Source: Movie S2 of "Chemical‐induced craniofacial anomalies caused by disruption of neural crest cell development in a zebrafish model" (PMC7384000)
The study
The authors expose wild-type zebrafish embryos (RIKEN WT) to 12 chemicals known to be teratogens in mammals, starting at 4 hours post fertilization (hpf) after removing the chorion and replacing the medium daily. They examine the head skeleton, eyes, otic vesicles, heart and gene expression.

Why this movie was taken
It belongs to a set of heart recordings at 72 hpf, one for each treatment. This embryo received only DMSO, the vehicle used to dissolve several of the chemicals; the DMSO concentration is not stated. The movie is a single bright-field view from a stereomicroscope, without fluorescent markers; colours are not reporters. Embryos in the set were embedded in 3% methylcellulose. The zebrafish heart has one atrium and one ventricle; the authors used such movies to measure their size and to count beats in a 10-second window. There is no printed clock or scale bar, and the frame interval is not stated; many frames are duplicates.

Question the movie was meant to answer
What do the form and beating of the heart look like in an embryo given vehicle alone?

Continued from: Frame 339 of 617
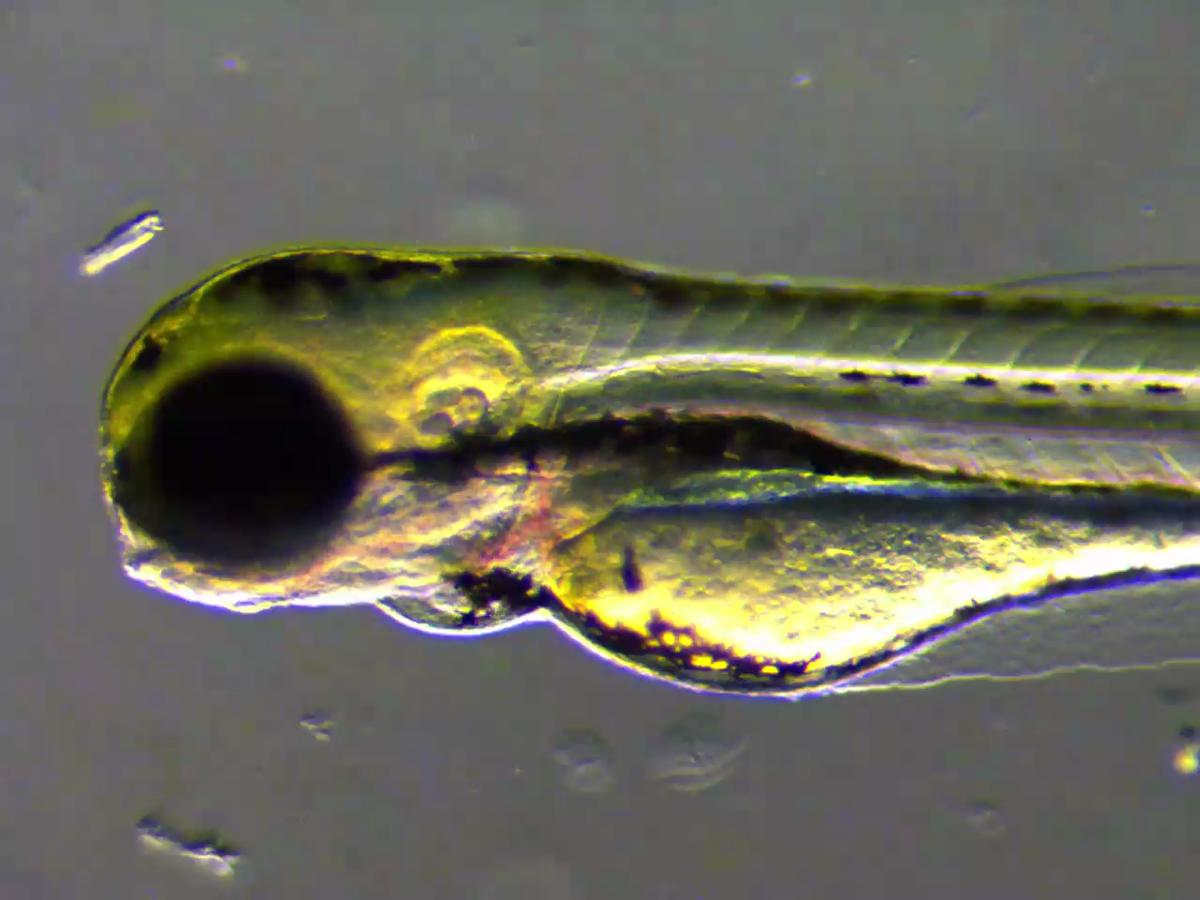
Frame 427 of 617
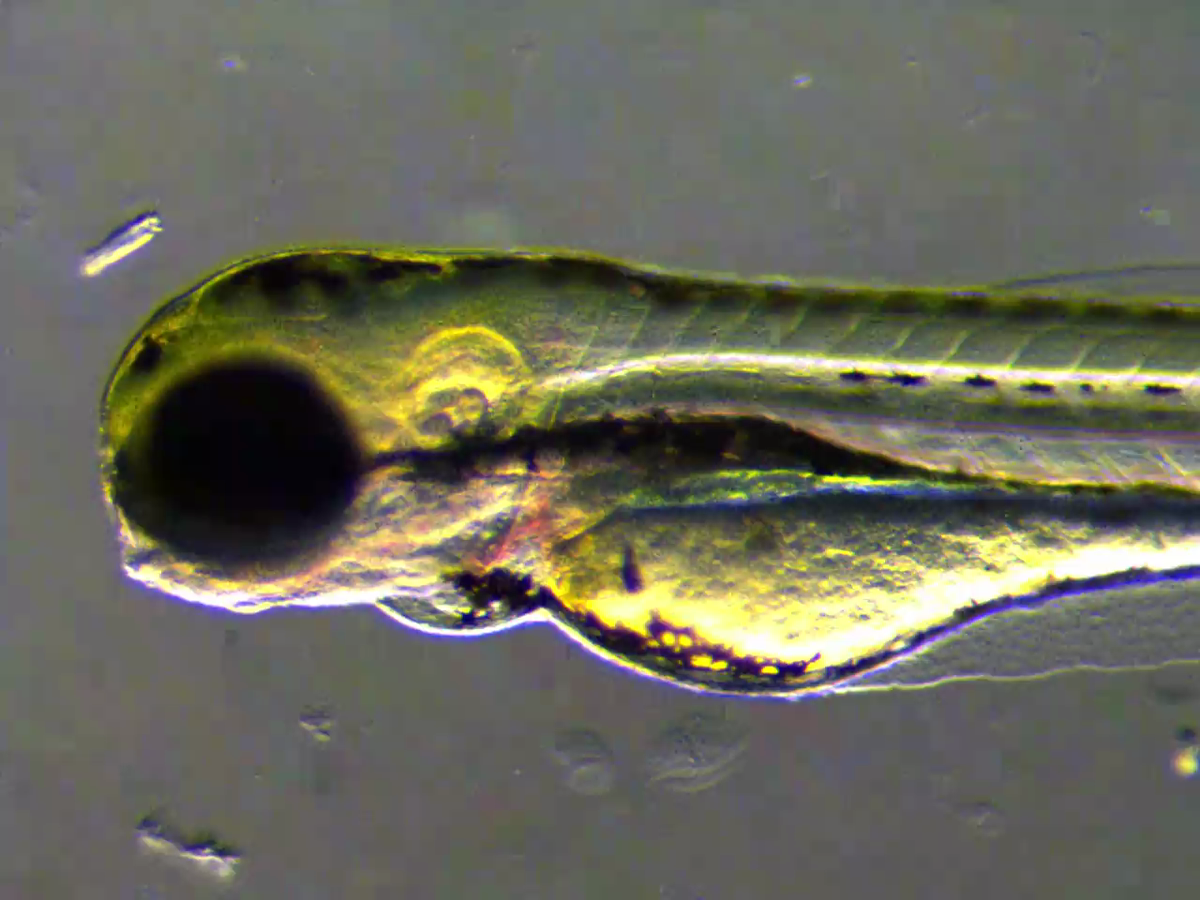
The atrium still empties sharply into the ventricle and refills in the same order. The filled atrium narrows near the melanophores and loses its tint within about five frames, while blood bunches at the venous inlet and a haemoglobin-tinted patch appears in the ventricle. Within about five more frames that patch has largely gone and the atrium again reaches the melanophores, so the ventricle has probably ejected as the relaxed atrium took in the waiting blood.

The atrium then stays filled, and its forward end deepens slightly, for the rest of the stretch. It makes no second narrowing and the ventricle stays pale, so this is one atrial contraction for one ventricular filling. With four emptyings since the previous sample, about twenty frames apart, the rhythm remains steady and conduction one-to-one.

The filled atrium's reach and the shallow pericardial bulge are unchanged, so this vehicle-treated embryo shows no visible atrial swelling or edema.

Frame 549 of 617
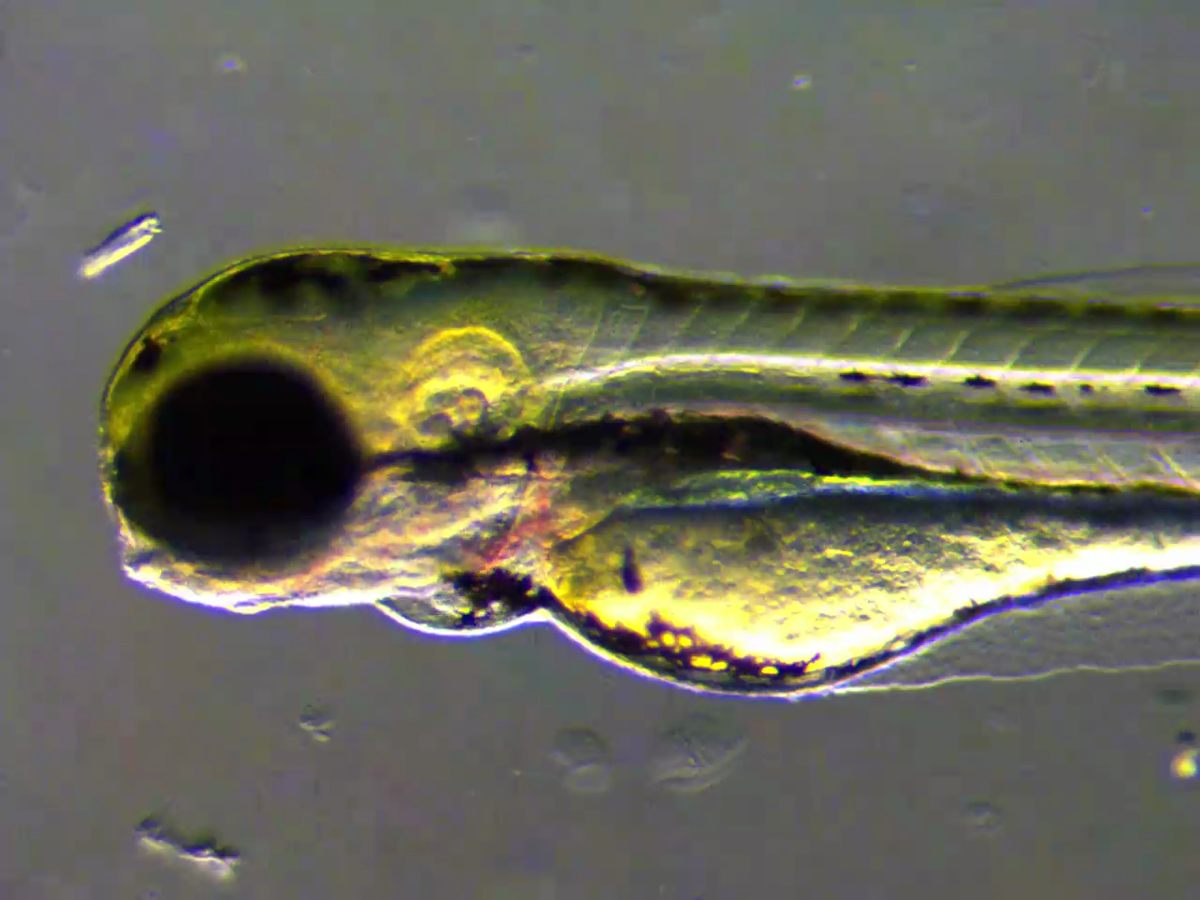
The heart is still emptying its atrium into the ventricle in the same order, and over this later stretch its pumping has not visibly weakened. The atrium stays filled at first, then loses its tint above the melanophores within about three frames. Blood bunches at the venous inlet, and a haemoglobin-tinted patch appears in the ventricle. This state lasts about five frames, roughly a quarter of the cycle and long enough for the ventricle to be starting its own contraction, then the patch fades as the atrium refills. The refilled atrium keeps its tint to the end.

Only one emptying shows in these twenty frames. Six have occurred since the previous sample, twenty to twenty-four frames apart, and each was followed by ventricular filling, so neither a skipped ventricular beat nor an extra atrial beat has appeared.

The atrium's filled reach and the shallow pericardium match the earlier state, so this vehicle-treated embryo still shows no visible edema or atrial swelling.

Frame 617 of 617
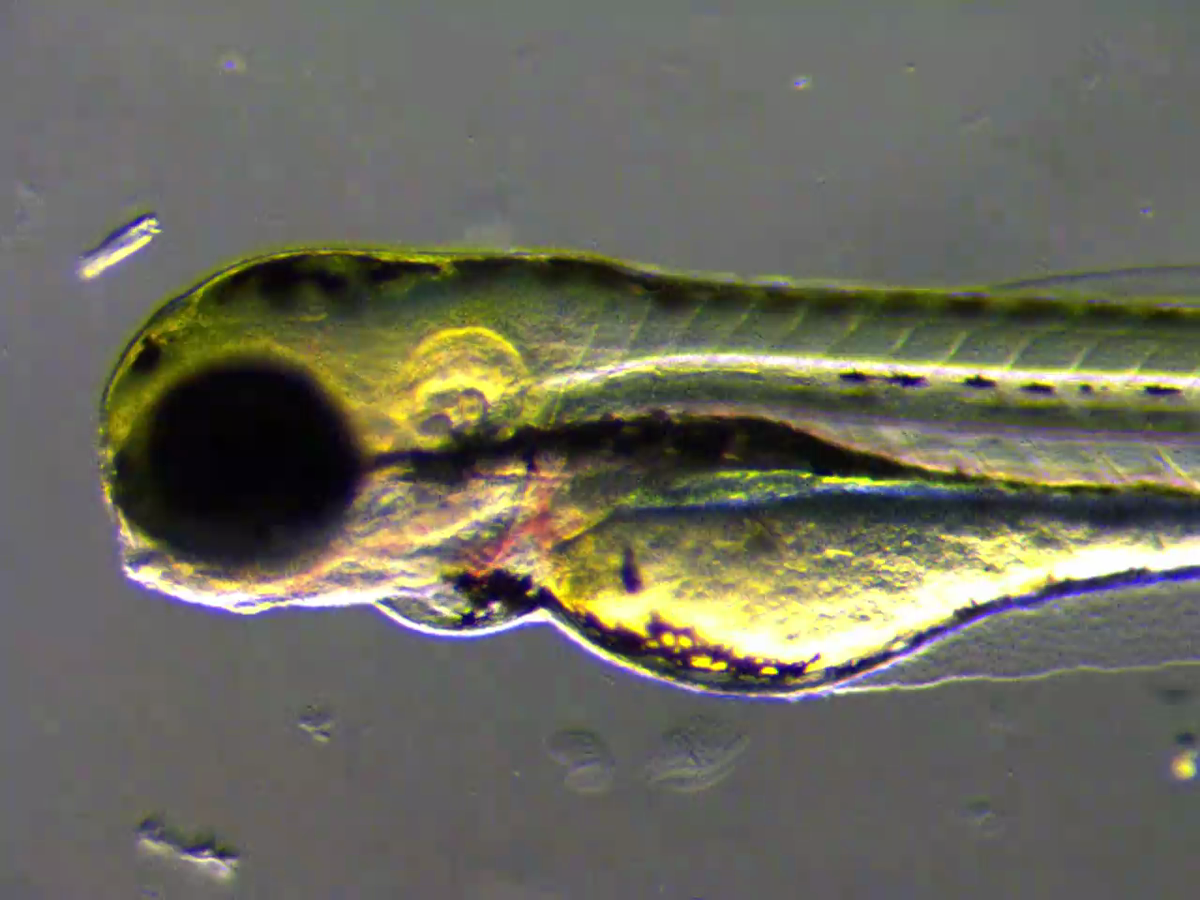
The heart ends the recording with another coordinated beat, and this time the relaxation half is clearest. The atrium is already nearly empty when the stretch begins: a haemoglobin-tinted patch sits in the ventricle and blood bunches densely at the venous inlet. The patch dims and then disappears over about eight frames, probably as the ventricle ejects, and blood extends from the inlet into the relaxing atrium. The atrium regains its reach to the melanophores within a couple more frames, then stays filled to the end, its forward end deepening last. Filling, like emptying, thus runs from the inlet toward the ventricle.

No second emptying appears in the twenty frames after this one, as expected for a heart whose beats have come about twenty-one frames apart since early in the recording.

The pericardium remains shallow and atrial reach unchanged. This DMSO embryo therefore shows sustained, regular atrium-to-ventricle pumping without visible edema or atrial swelling; its rate in beats per minute and its ventricular size remain undetermined.

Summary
This embryo's heart pumps blood in two steps. The atrium contracts and fills the ventricle, which then probably ejects while the atrium relaxes and takes in venous blood. Haemoglobin tint traces the handover. By about frame 5 the atrium pales above the melanophores, the ventricle becomes faintly tinted and blood stands densely at the venous inlet; by frame 11 the atrium has partly refilled. Frames 11 to 25 are one held image, also present in other recordings of the set, so they are not a pause. From frame 37 to 597 the atrium empties 28 times, and each time the ventricle fills. Emptying takes about three to five frames, and the atrium holds blood for about two thirds of the cycle.

The end of the atrium nearest the inlet clears and refills a few frames before the forward end. This fits a contraction wave starting at the venous pole, as described in wild-type zebrafish embryos (PMC3473062).

Beats come about 21 frames apart (18 to 24, with each image held for about three frames). The pericardium stays shallow and the filled atrium keeps its reach throughout, so pumping continues without visible decline.

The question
The movie answers the question for beating, and partly for form. With vehicle alone, the heart sits in a shallow pericardium without visible edema and moves blood regularly from atrium to ventricle, one ventricular filling for each atrial contraction. The beats near 119, 223, 325, 411, 535 and 597 show this best.

Form is less clear. Melanophores hide much of the ventricle, and the atrium is seen mainly through its blood, so looping, wall thickness, valves and chamber size cannot be judged securely. Rhythm is steady within the image spacing, but beats per minute remain undetermined without a frame interval. One embryo also cannot show that DMSO has no effect.

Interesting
1. Blood bunches at the venous inlet whenever the atrium empties, and the build-up begins late in atrial filling. It may be venous return waiting for relaxation, or partly backflow through an immature inlet. The bunching is clear; its cause is not. High-speed tracking of labelled red cells, such as in a gata1:dsRed line, would show flow direction.

2. The control embryo of Movie S1 beats about every 18.6 frames, so this DMSO heart is about a tenth slower if both recordings share a frame interval. Embryo-to-embryo variation or temperature could explain so small a difference, and I have low confidence that DMSO does. In other work 4% DMSO slowed the zebrafish embryonic heart strongly (PMC12360551), but the dose here is not stated. Timed recordings of many siblings with and without DMSO would decide.

3. The trunk muscle shows no twitch in the sampled frames while the heart beats. Methylcellulose may simply restrain the embryo, or it may be anaesthetised, which the background does not say; tricaine can depress zebrafish heart function (PMC13604212). The stillness is fairly certain, its cause a guess. Touch responses and heart rates with and without anaesthetic would distinguish these.

